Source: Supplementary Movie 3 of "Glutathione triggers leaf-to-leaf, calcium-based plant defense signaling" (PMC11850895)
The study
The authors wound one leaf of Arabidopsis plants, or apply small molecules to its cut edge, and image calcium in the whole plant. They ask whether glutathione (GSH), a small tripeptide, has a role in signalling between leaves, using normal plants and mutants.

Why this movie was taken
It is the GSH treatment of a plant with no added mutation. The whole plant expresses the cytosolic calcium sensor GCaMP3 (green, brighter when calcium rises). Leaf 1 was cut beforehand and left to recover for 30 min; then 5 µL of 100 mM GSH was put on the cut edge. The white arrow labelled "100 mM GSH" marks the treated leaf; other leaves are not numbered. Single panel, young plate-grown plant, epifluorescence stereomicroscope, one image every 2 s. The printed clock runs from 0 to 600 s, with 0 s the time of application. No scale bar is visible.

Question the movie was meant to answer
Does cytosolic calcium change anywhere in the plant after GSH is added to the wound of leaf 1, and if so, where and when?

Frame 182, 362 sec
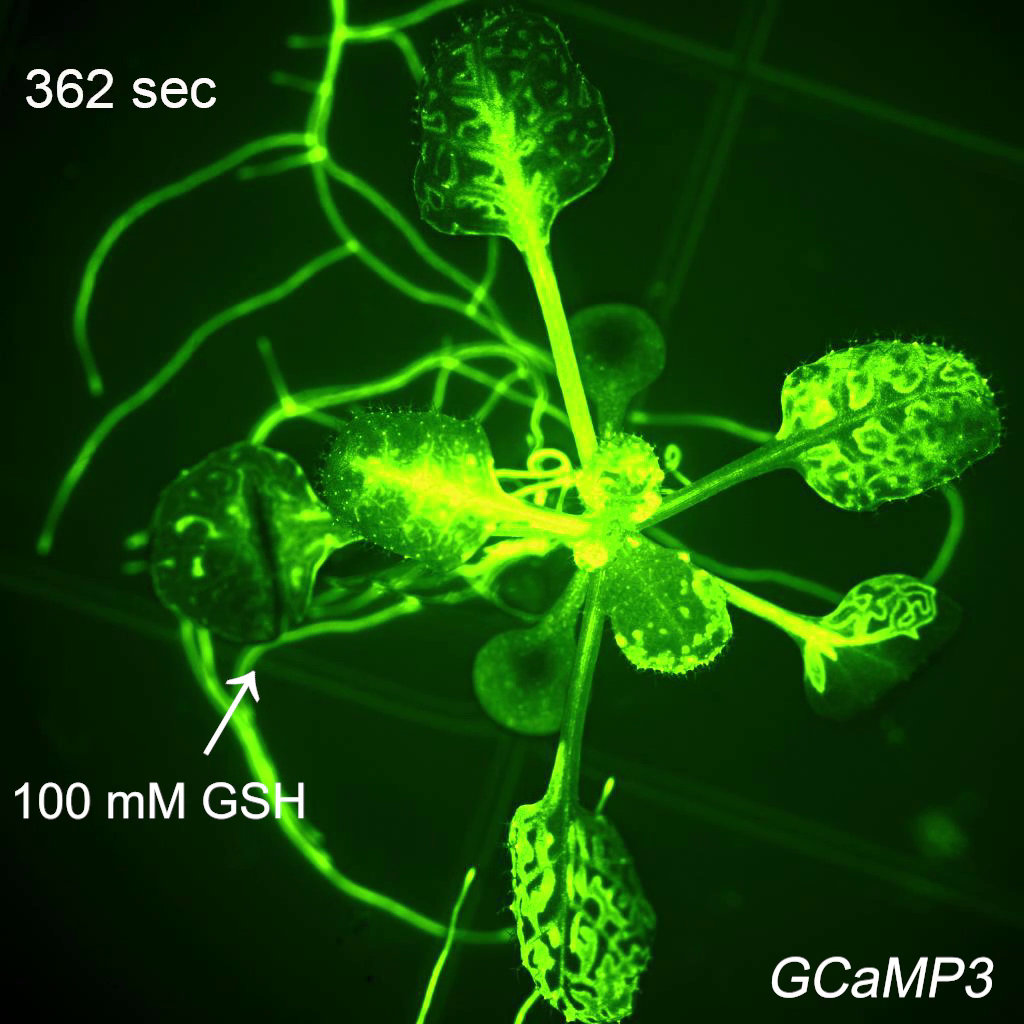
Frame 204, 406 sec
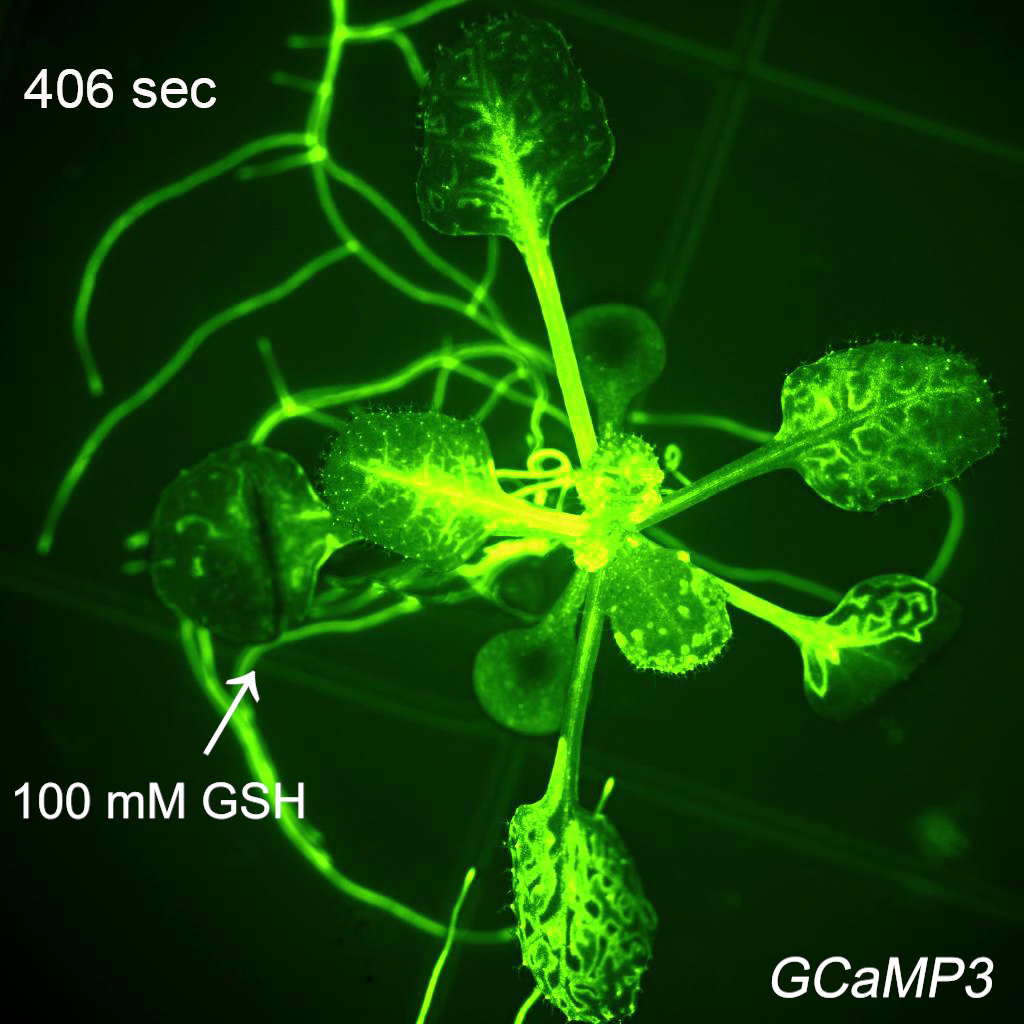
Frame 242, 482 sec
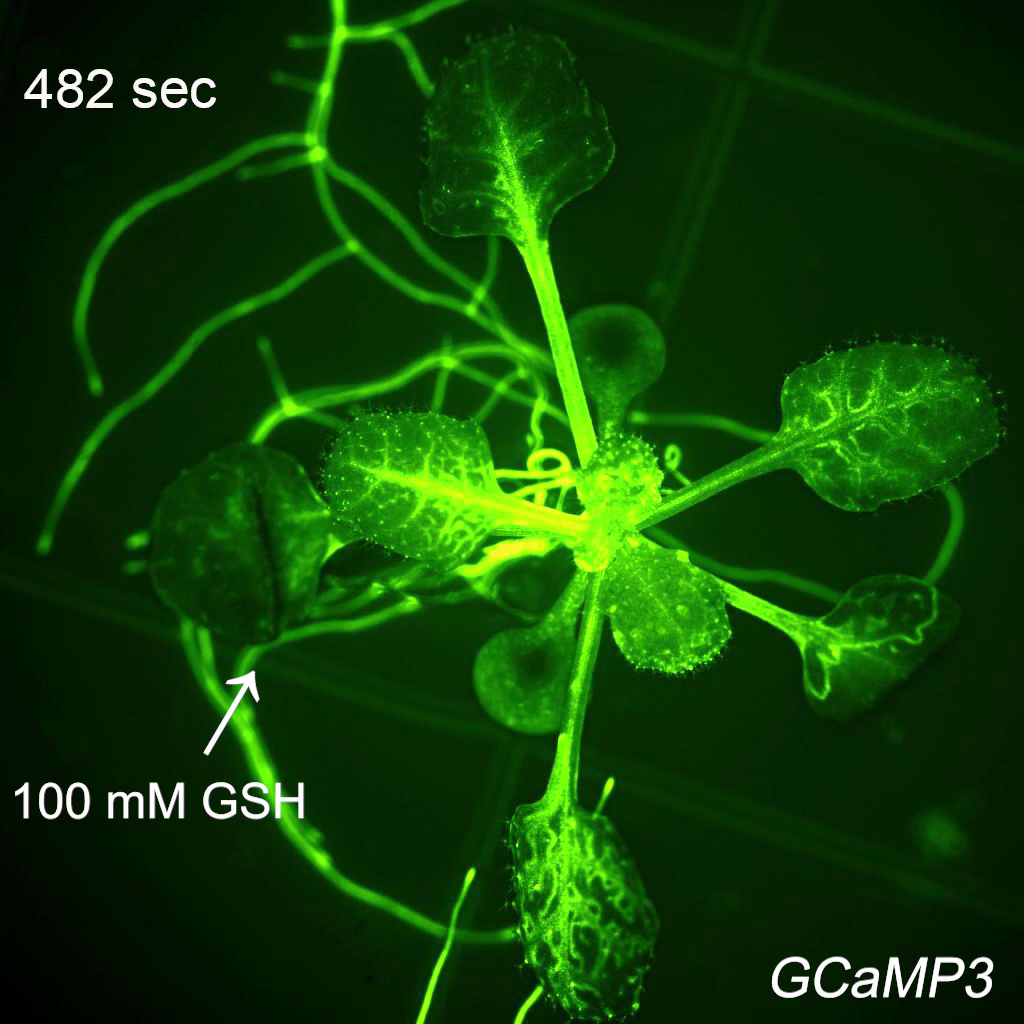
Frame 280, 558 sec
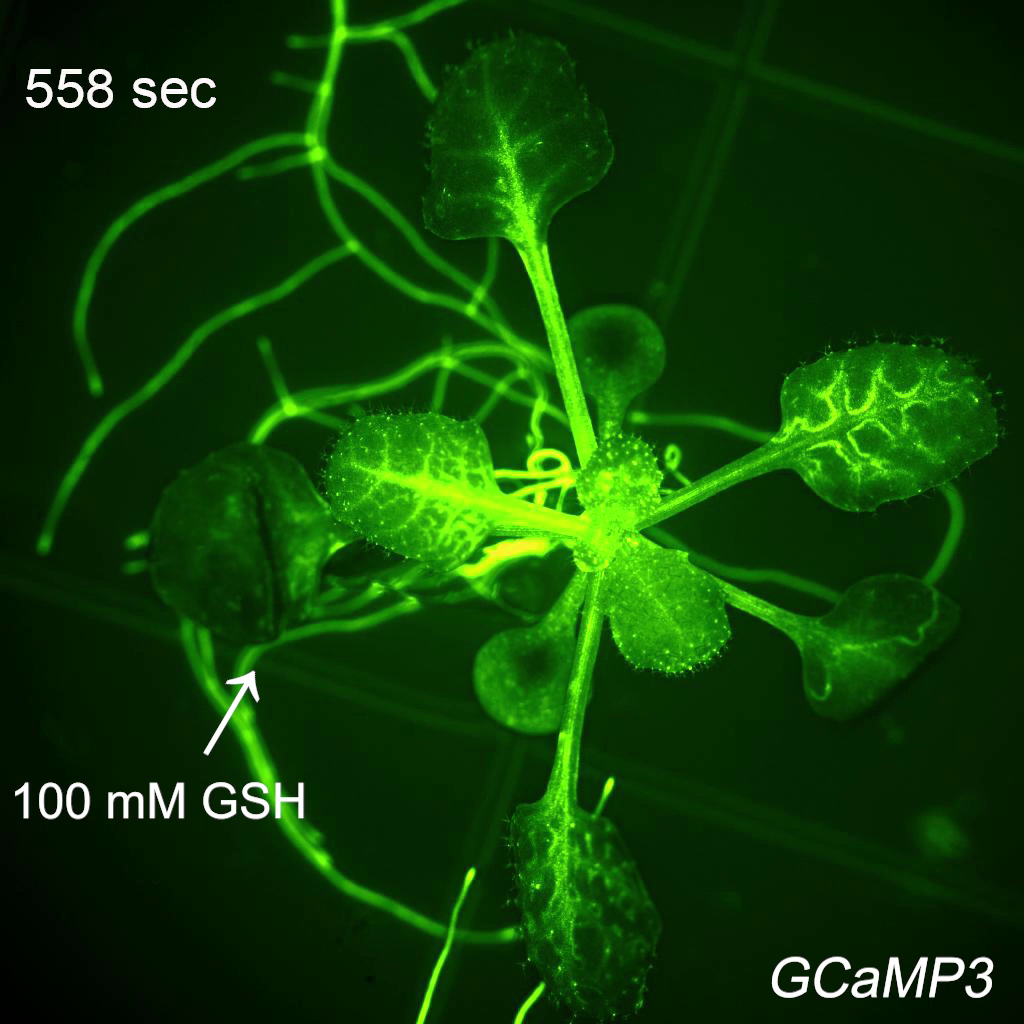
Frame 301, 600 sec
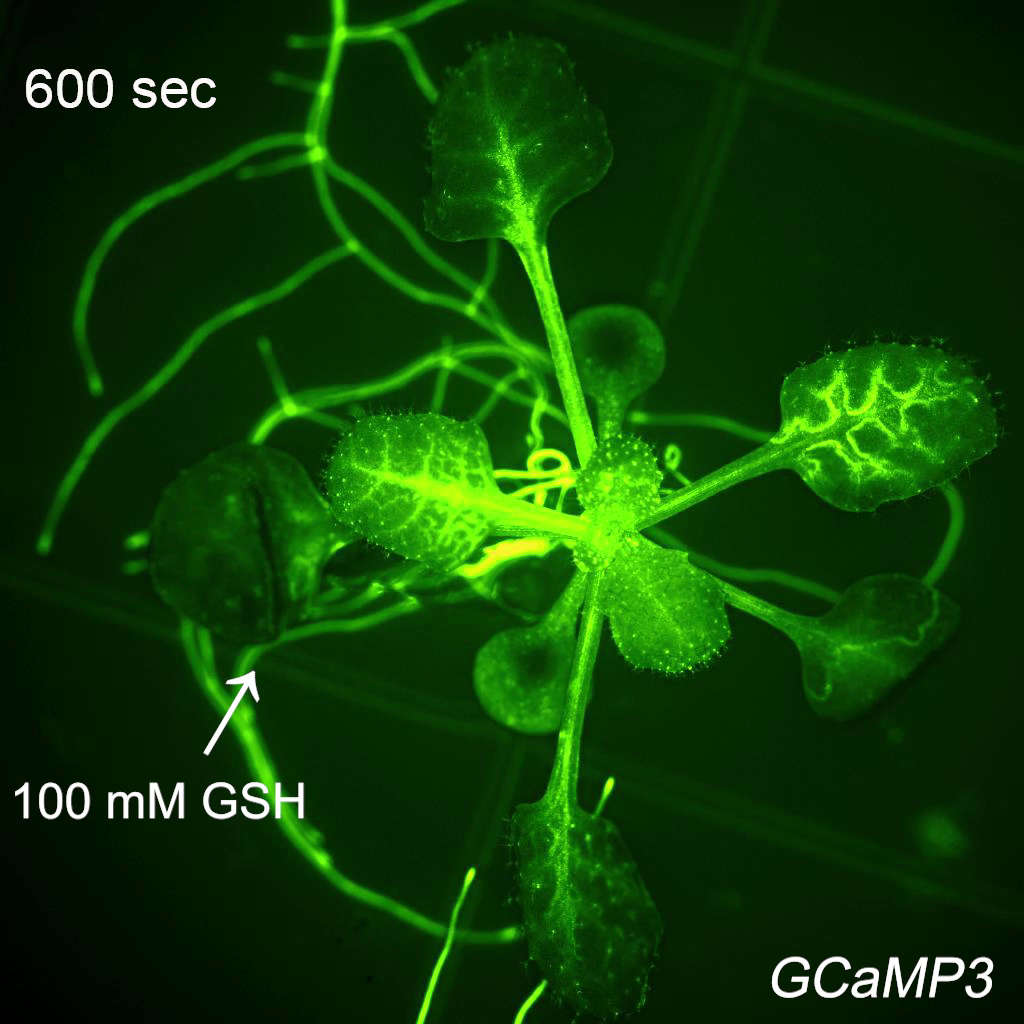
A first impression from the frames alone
Late second calcium rise beside the main veins of one leaf. Seen: the third leaf's marginal patches fade, a low is reached near 460 s, then GCaMP3 thickens into branching bands along the midrib and side veins and is still rising at 600 s, while leaf 1 is near baseline and other blades decline. The patch interiors stay dark. Inference: the re-rise could be slow escape of trigger from large veins, a delayed second delivery, or renewed release where channels recovered while older patches remain refractory. A single pulse of stimulus followed by uniform clearance does not predict it.

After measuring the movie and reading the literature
Leaf calcium rises again around first-wave patches
In one leaf of one plant, after the first calcium wave had faded, calcium rose a second time in narrow bands along the vein-side edges of the patches that had lit up first, while the patch centres stayed dark.

The decisive tests cannot be run on these movies: cutting the petiole at about 400 s, a second stimulus, imaging past 600 s, and replicates of this leaf. So the pattern is established, its cause is not.

When glutathione is put on cut leaf 1, the leaf on the opposite side first lights up in patches between its veins, peaking at about 260-340 s, and then fades. The first reader saw bands beside the main veins brighten again. That is real. Band pixels peak at 360 s, fall to a low at 460 s and climb past their first peak by 600 s, still rising. Drift is about 1 pixel over 200 s. One correction: leaf 6 is flat at the end and not declining.

The bands trace the vein-side edges of the first patches. Re-rise is commonest from 1 pixel inside to 3 pixels outside that edge, rare in patch cores and absent further out. Over half of the band pixels had already fired, later than the rest. Pixels with the largest and earliest first peaks re-rise least, but below that top range first-peak size makes little difference. The band barely moves.

This sharp form is in 1 of 6 movies. A looser fall-then-rise is in 5 of 6, one plant each: leaf 6 after glutathione (low about 380 s), glutamate (low about 400 s) and wounding (low about 140 s), and a small area of glr3.6. In the wounding movie it spreads from veins near the petiole. The glr3.3 movie has no strong first wave and is no test; its veins brighten slowly by eye.

I favour a general second phase fed from larger veins. Three results speak against parts of this. The band does not spread from the midrib. In the glutathione and wounding close-ups the re-rising pixels had the larger first peaks, so 'strongly fired tissue is refractory' is not a general rule. In the main leaf, cores are also further from veins and partly saturated, so position and first-peak size are confounded. Re-firing of the leftover front in place remains a serious rival.

The paper passages and figures I opened describe first-wave direction only; its stills of this plant stop at 400 s and curves at 500 s. Figs 1 and 3 and Supplementary Figs 5 and 9 stayed unopened. The nearest paper opened, PMC9586480, describes a slower vein-to-tissue wave, not a second rise at patch edges. A second wound phase may be reported in papers I could not open.

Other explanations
1. Re-firing in place of the residual first-wave front: edge cells never returned to baseline (D about 109 at 464 s). For: almost no movement; starts from the leftover ring. Against: second phases elsewhere are broad (Movie 6) or start at veins (Movie 8). About 30%.
2. Delayed second delivery from leaf 1. For: nothing specific. Against: leaf 1 is near baseline by 480 s, though calcium there does not report GSH transport. About 12%.
3. Late first firing of tissue not reached before. For: 42% of re-rise pixels were below the fired threshold. Against: the other 58% had already peaked. About 10%.
4. Focus, leaf angle, drift or display. Against: drift about 1 px, smooth rise over 140 s, unchanged surroundings. About 3%.

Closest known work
Nearest opened: PMC9586480 (passages): a fast vascular wave, then a slower 'distal' wave spreading from veins into tissue by diffusion of amino acids. Same: a later, vein-linked wave. Differs: outward spread of one response, not a fall and a second rise. Left as new: a second rise lying along the edges of first-wave patches, in one leaf.
PMC12411437 (opened, passages): spread of the wound wave from first- to third-order veins, reduced in cngc2 and cngc4; searched terms for a second phase absent.
PMC11850895 (source, opened): first-wave direction only.
PMC10828190 (not opened; abstract): glutathione in xylem triggers electrical signals.
PMC10286661 (not opened; abstract): biphasic calcium response to extracellular ATP in roots.
Lead from memory, untested: Moe-Lange et al. 2021 on MSL10 and prolonged wound calcium; recalled id not in the open collection.

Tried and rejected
Drift, focus and bleaching: rejected as main cause. Fall-then-rise unique to one leaf or to GSH: rejected (Movies 5-8). Band as purely first-time firing: rejected for 58% of pixels. Outward leak from midrib into patches: not supported. General rule that strongly fired tissue does not re-rise: not supported (against in Movies 6 and 8). Early troughs at 48 s in Movie 8 discarded because the field shifts there; glr3.3 detections at 90-156 s not counted because they follow no first wave. Colour scale in close-ups: green rises before red, so the sum orders brightness, but green saturates.

